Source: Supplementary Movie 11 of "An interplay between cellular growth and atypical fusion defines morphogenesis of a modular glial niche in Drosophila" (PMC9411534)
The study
The authors examine how cortex glia (CG), which form a network around neural stem cells in the Drosophila larval central nervous system, grow and organise, and whether neighbouring CG territories share contents.

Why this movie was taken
CG in a dissected, living larval nervous system were randomly labelled with CoinFLP to express cytosolic GFP (green) or cytosolic mCherry (magenta). The authors chose a GFP clone with a GFP-only part, a part where both colours overlap, and mCherry-only neighbours. The overlap was divided into a higher-GFP and a lower-GFP subzone. This is one of a set of FLIP (fluorescence loss in photobleaching) experiments: a laser repeatedly bleaches GFP in a small area of the lower-GFP overlap subzone. mCherry is the channel not deliberately bleached. One confocal plane is filmed over 100 continuous acquisitions; the printed clock runs from 00:00 to 02:26 (apparently min:s). Scale bar 5 µm. The bleached area is not outlined in the frames shown.

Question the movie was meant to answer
When GFP is bleached in one subzone, which regions, if any, lose GFP signal, and by how much?

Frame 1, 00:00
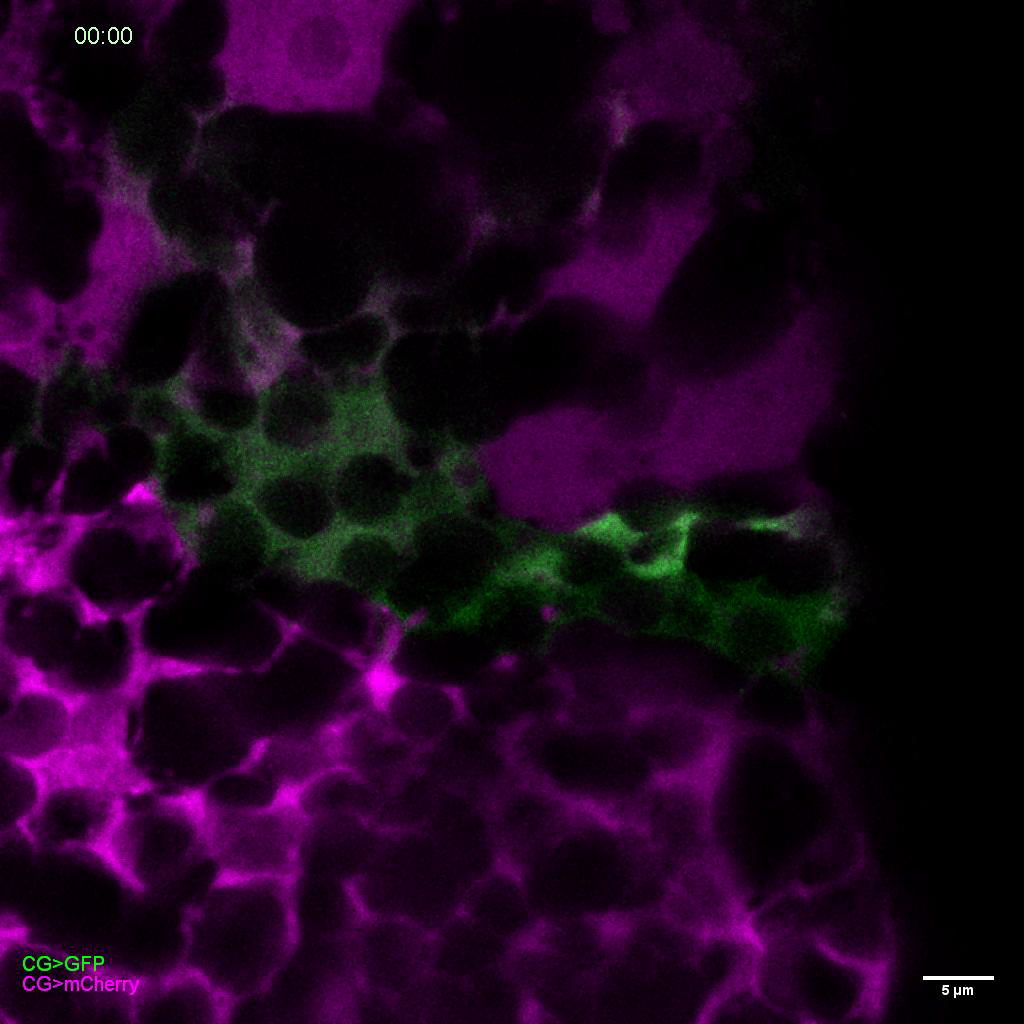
Cortex glia build the niche of the larval nervous system: their thin, branching cytoplasm wraps neural stem cells and their neuronal progeny (PMC10635556), which are probably the unlabelled round profiles enclosed by the fluorescent meshwork. CoinFLP makes each glial cell choose one of two reporters at random, so territories carrying both GFP and mCherry suggest that neighbours have shared contents, as the study proposes through atypical fusion. A polyploid glial cell that recombined its gene copies differently could also look like this.

FLIP tests continuity. Unbleached GFP diffuses through connected cytoplasm in seconds, so repeated bleaching at one spot should drain everything joined to it, more slowly across narrow passages, while separate compartments keep their signal.

At this baseline, the GFP clone spans a broad mesh around several cell bodies, brighter processes toward the tissue edge and a dimmer, nearly GFP-only sheet beside them. mCherry mixes with GFP in the mesh and in strands leading deeper from it. The strong mCherry-only network abuts the clone at a sharp border, arguing against free exchange there. The reporter balance is not a simple record of past mixing: companion movies of what appears to be the same clone bleach GFP in the sheet and mCherry in the processes and mesh, and the mesh here has about the low mCherry level at which one of them ends. No GFP loss can be judged yet.

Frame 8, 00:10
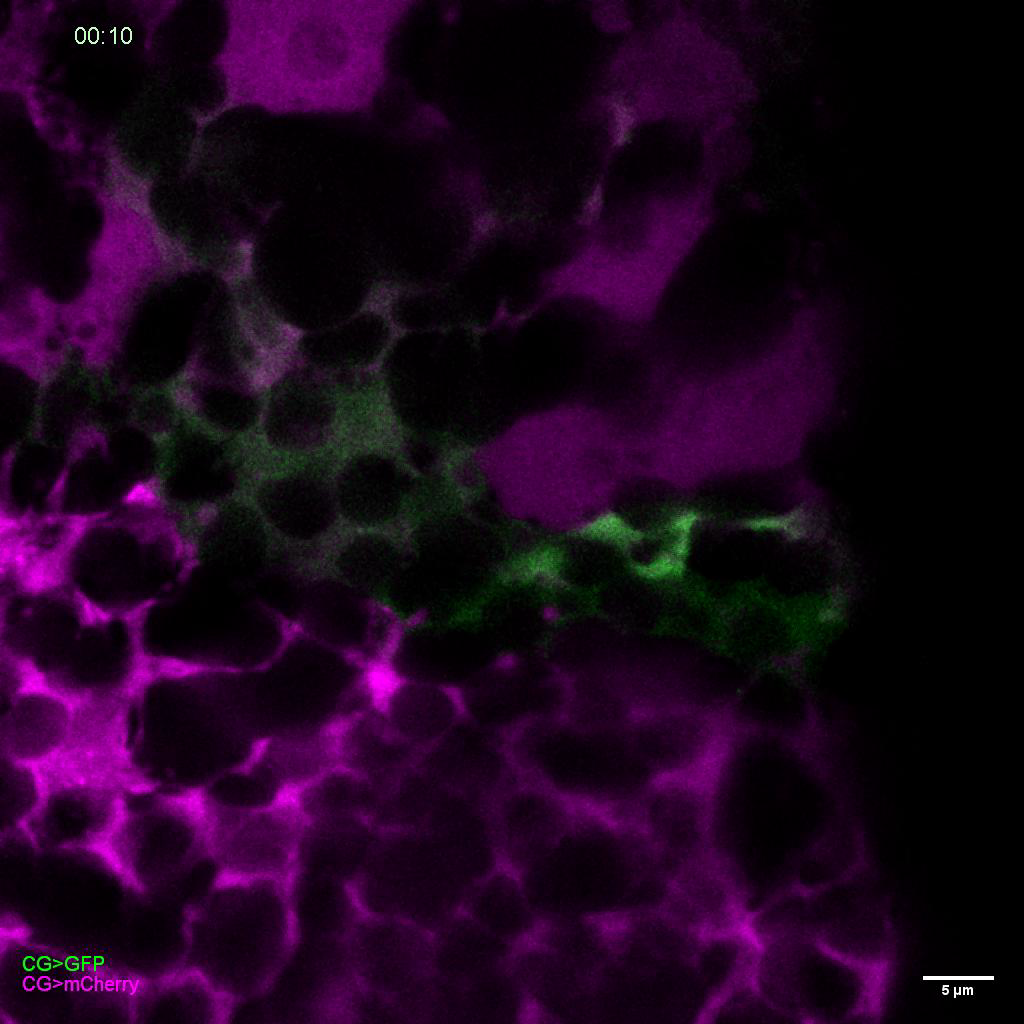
The mesh-like part of the clone has lost about a third of its GFP within ten seconds, as expected if bleaching repeatedly removes fluorescence from a shared pool of mobile cytoplasmic protein. The decline begins in the first acquisitions and is strongest in the cytoplasm facing the mCherry-only network, where GFP falls by more than half, while the broad pocket about 12 µm away loses only about 15%. That gradient suggests the laser is hitting near the most depleted part, with unbleached GFP diffusing in from the rest of the mesh around the enclosed cell bodies.

mCherry mostly persists in the same cytoplasm, dipping only around the most depleted part, so the glia have not leaked, collapsed or left the focal plane; GFP is being lost selectively.

The bright processes toward the tissue edge keep about 95% of their GFP. The dimmer sheet beside them drops by about a fifth, mostly in the first five seconds and throughout its extent. A companion movie of this clone, with mCherry bleached instead of GFP, shows a similar early drop in the sheet, so it probably comes from imaging, for instance GFP entering a transient dark state (PMC4169462), and not from drainage. Whether slow passages join these subzones to the mesh is still undecided.

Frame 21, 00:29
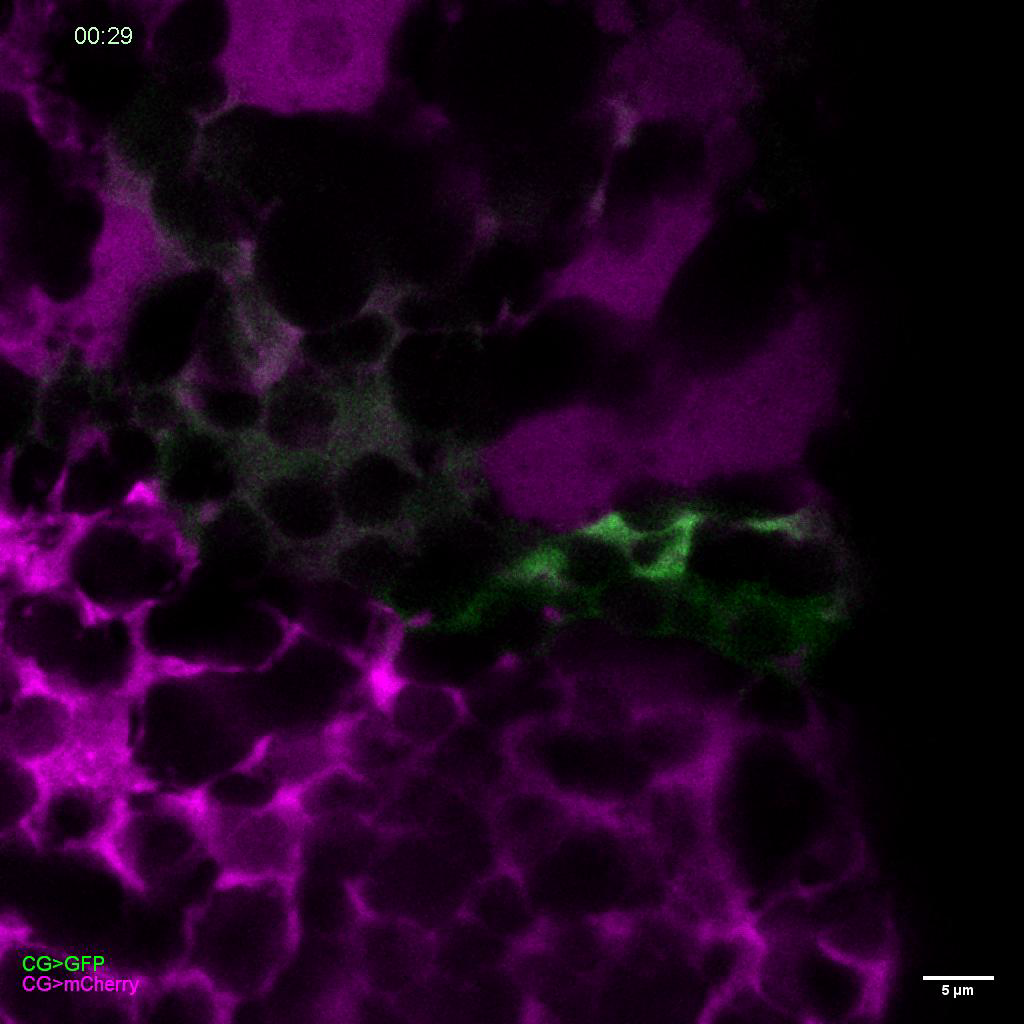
The mesh-like part of the clone keeps draining, to about half its starting GFP, as expected when distant cytoplasm feeds a sink at the laser. The broad pocket between the cell bodies has dropped to about two thirds of its starting GFP, but it stays well above the cytoplasm around the presumed laser site, which is down to about a quarter. The gradient therefore persists: GFP must still travel around the enclosed cell bodies, so the mesh behaves as connected but not instantly mixed cytoplasm. Fine processes at its far side, roughly 20 µm from the presumed laser site, have begun to follow. Steady mCherry again argues against leakage or focus drift.

The glial processes toward the tissue edge barely change. Their near end lies only about 17 µm from the presumed laser site, closer than the fine processes already draining, so distance does not explain their retention. Loss reaches the faint cytoplasm in between and roughly the outermost micrometre of the processes, then stops. This favours a membrane barrier or a very narrow passage. The sheet beside them has almost stopped fading.

The mixed-reporter strand leading deeper from the mesh has lost about a seventh of its GFP, a slower loss that would fit a narrow connection.

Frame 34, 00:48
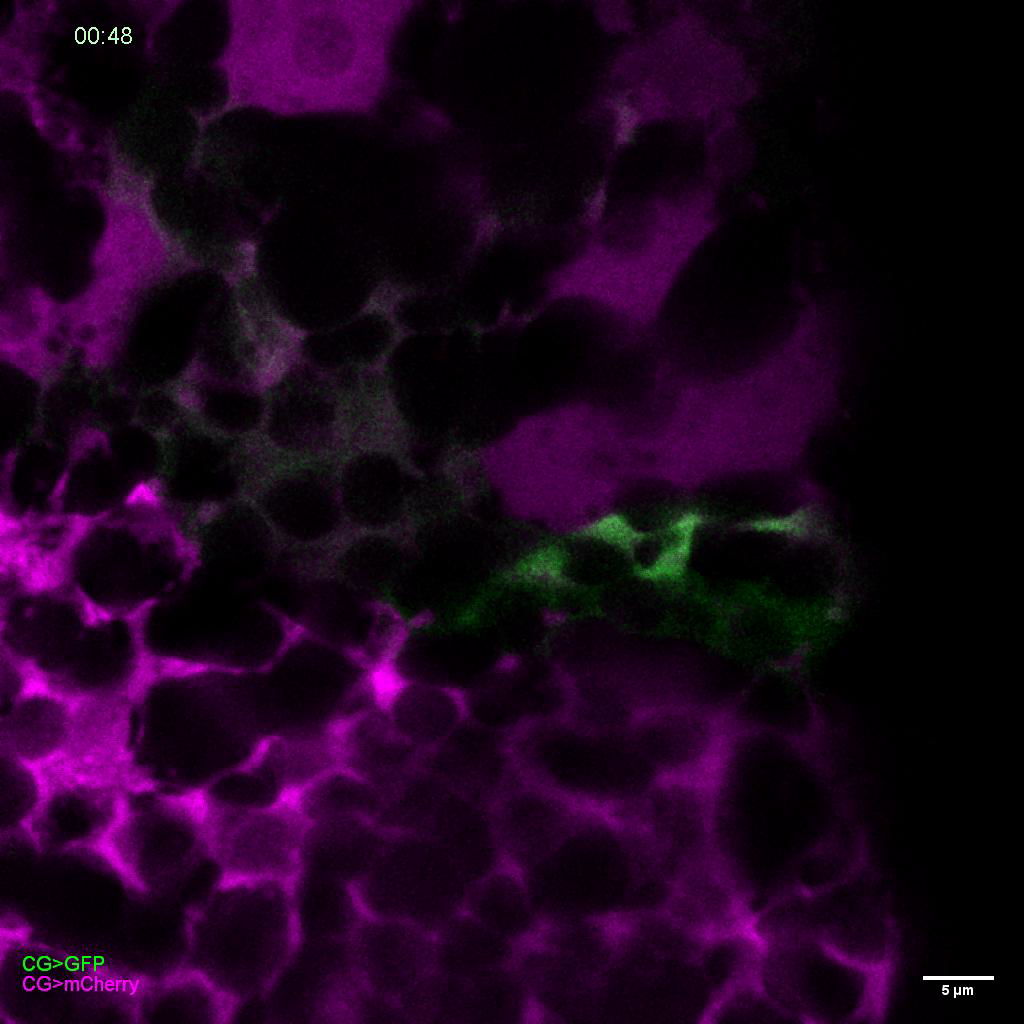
The mesh-like glial cytoplasm is still losing mobile GFP at a substantial rate, from about half to a little over a third of its starting level in these nineteen seconds. The broad pocket falls to about half, and the cytoplasm around the presumed laser site to a fifth, so a supply gradient still runs across the mesh. The fine processes at its far side fall to about 60%, which shows that the drained compartment reaches roughly 20 µm.

The strand leading deeper from the mesh keeps about four fifths of its GFP, and an edge of brightness is appearing where it meets the mesh. It may drain through a narrow neck, or belong to another pool.

The processes toward the tissue edge stay bright. They carry some mCherry with the GFP, so they are probably the higher-GFP overlap subzone, and the dimmer sheet beside them, with little mCherry, the GFP-only part. The tapering end of the sheet still holds signal right beside the drained mesh, so a membrane boundary or a very restricted passage is likely there too. Two subzones can therefore contain both reporters without mixing freely now, perhaps because earlier exchange was brief or local.

The mCherry-only network keeps its form and nearly all its signal, so the glia remain intact.

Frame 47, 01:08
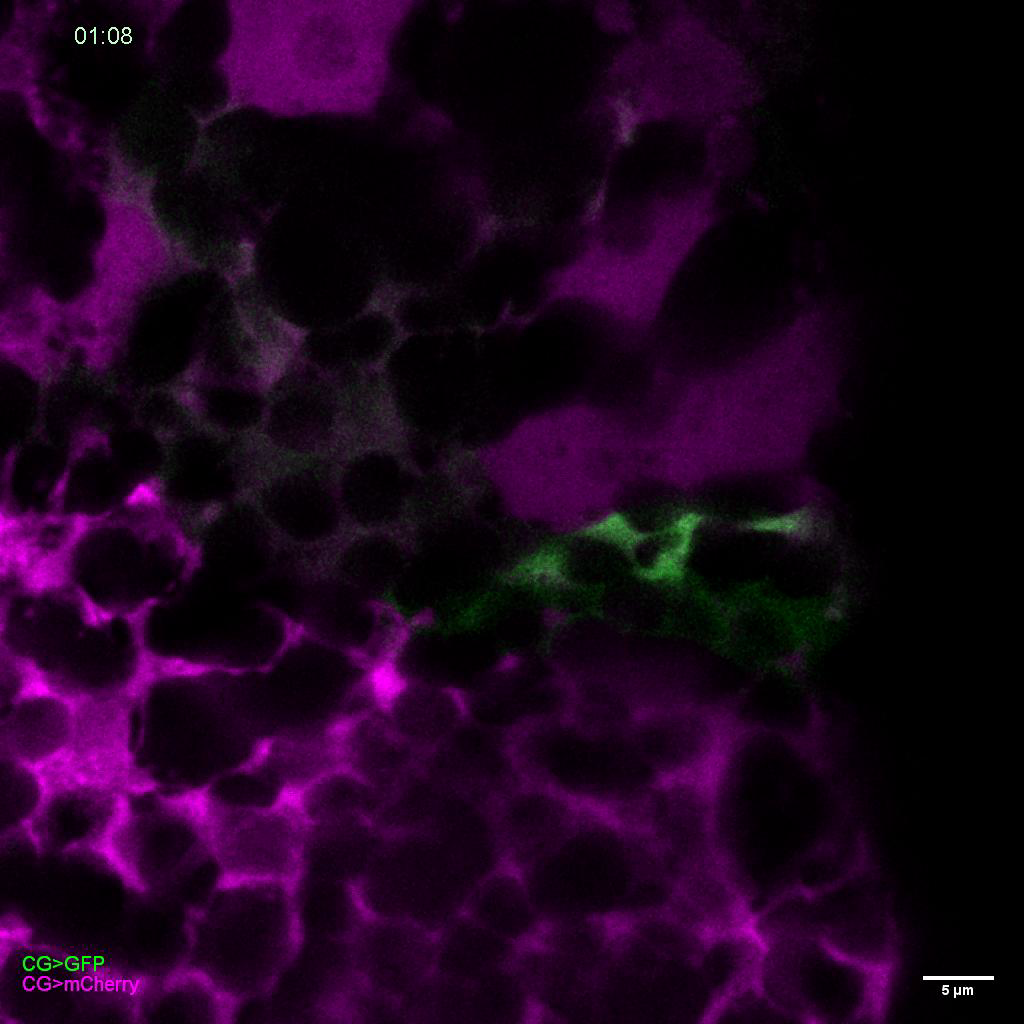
The mesh keeps draining, now below 30% of its starting GFP, with the pocket near 40% and the cytoplasm around the presumed laser site near 15%. The absolute loss is smaller because less GFP is left, and the fractional rate has eased from about 2% to about 1.4% per second since the first half-minute. This is depletion of a finite, shared pool in which the far parts now set the pace, and no plateau has been reached.

The strand leading deeper into the tissue now stands out against the drained mesh, holding about 70% of its GFP. Its loss exceeds that of the processes toward the tissue edge, so a slow connection to the mesh is plausible.

The GFP-rich processes stay bright, and the presumed GFP-only sheet dims only marginally. A narrow passage into the mesh should deplete the nearest cytoplasm first, yet the sheet's tapering end next to the mesh has hardly changed over the last minute. That fits acquisition bleaching better, although very slow leakage remains possible. More than a minute of bleaching thus strengthens the case that the two overlap subzones are not freely connected now. Steady mCherry in the neighbouring glia again argues against focus drift.

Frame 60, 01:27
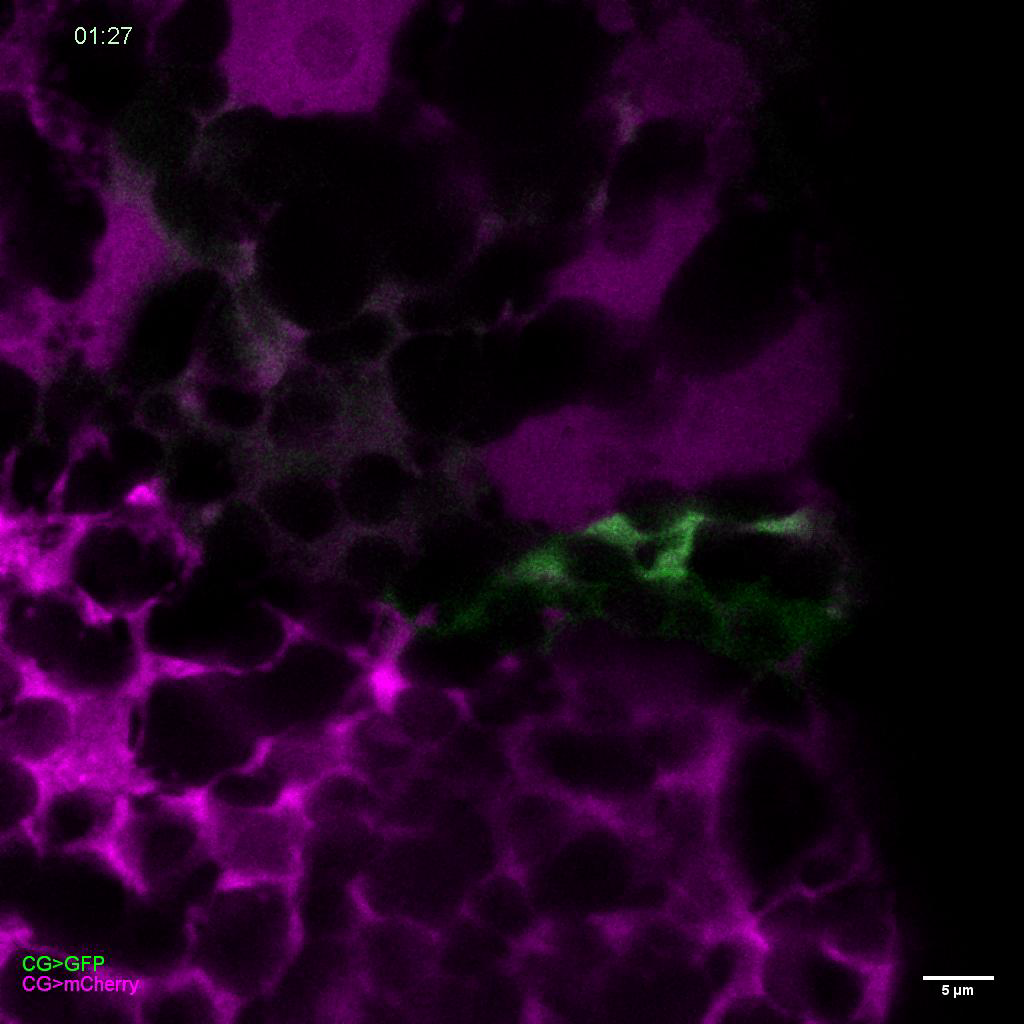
The mesh goes on losing GFP, though slowly enough to be easy to miss: it falls from about 28% to 23% of its starting level. The loss is roughly 1% of the remaining signal per second. The pocket still holds proportionally more than the cytoplasm around the presumed laser site, so the mesh is not evenly depleted and GFP is probably still diffusing toward the sink.

The strand leading deeper from the mesh keeps about two thirds of its GFP, most in its deeper reach and less near the mesh. That order fits slow drainage through a restricted neck. Its mCherry has also slipped somewhat near the mesh, so part of the dimming may be a small focus change.

The GFP-rich processes toward the tissue edge hold about nine tenths of their signal, and the tapering end of the sheet nearest the mesh is unchanged. With the mesh kept low in GFP, an open connection should keep drawing GFP out of this territory, so its stability further favours separation, though not an absolute seal. Bleaching in the mesh cannot show whether the processes and the sheet exchange GFP with each other. The mCherry-only network is unchanged, so the glia remain intact.

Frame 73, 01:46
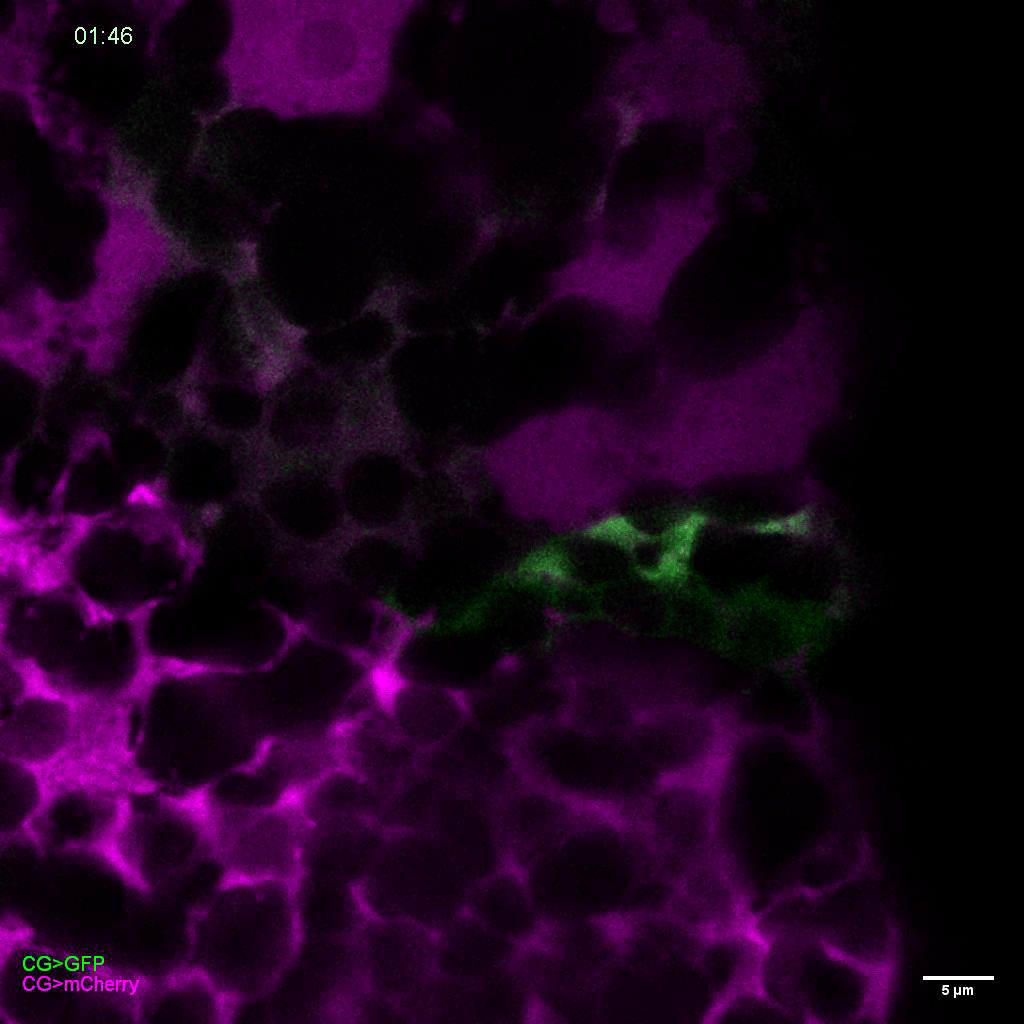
The mesh continues its slow decline, to about a fifth of its starting GFP, while the processes toward the tissue edge dim by only a few percent. Almost two minutes of bleaching have cost these processes about a tenth of their GFP, no more than they lose in a companion movie in which GFP was not the bleached reporter, so most of that is probably wear from imaging. The sheet's tapering end, closest to the mesh, is flat. This continues to favour separate cytoplasmic pools, although extremely slow exchange cannot be excluded.

That tapering end also lies against a bright mCherry-only glial process, and the two reporters remain distinct there, with no visible spread of either into the other. Close contact between neighbouring glia is thus not enough for free mixing; a plasma membrane probably separates them, although it is not labelled here. The mCherry-only network keeps its shape around the enclosed cell bodies, so the niche remains intact during the test.

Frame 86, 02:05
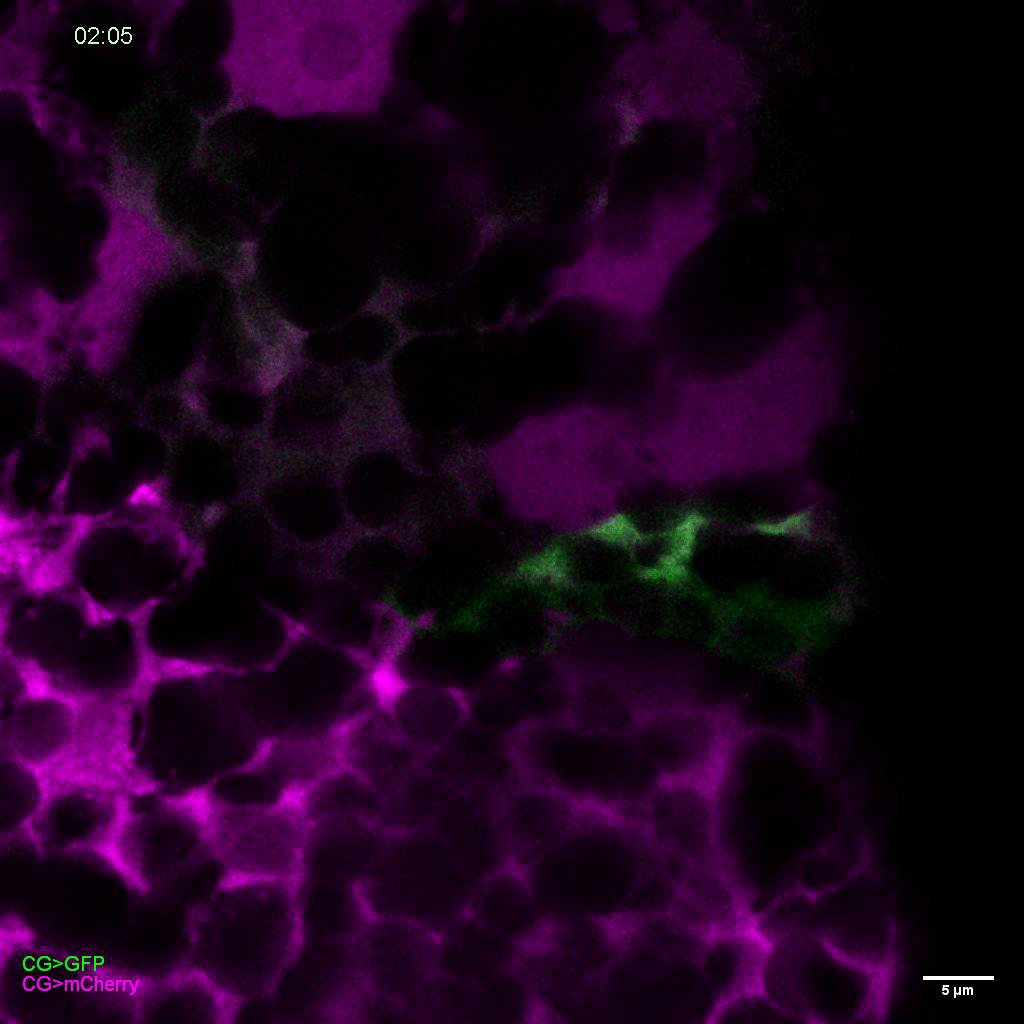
The mesh loses a little more GFP, to about 16% of its starting level, and the fine processes on its far side reach about 20%. The whole compartment, out to roughly 20 µm from the presumed laser site, has therefore drained, with its broad pocket still the last to empty. The strand leading deeper from the mesh holds about 60%, clearly brighter than the cytoplasm it joins, as expected of a branch that exchanges only slowly.

The GFP-rich processes near the tissue edge remain bright, at nearly nine tenths of their starting signal. The sheet beside them has slipped slightly, but its end nearest the mesh has not, so no loss advances from that side. After two minutes, this still favours a barrier between the two GFP territories.

The mCherry-only glia are unchanged, and the mesh keeps about nine tenths of its mCherry, so the depleted cytoplasm is still in place and intact. That stability does not show that mCherry is immobile: it is not being deliberately bleached, so molecules could move freely within each territory without altering its brightness. The test therefore reports present-day GFP exchange, not how mCherry first came to share these territories.

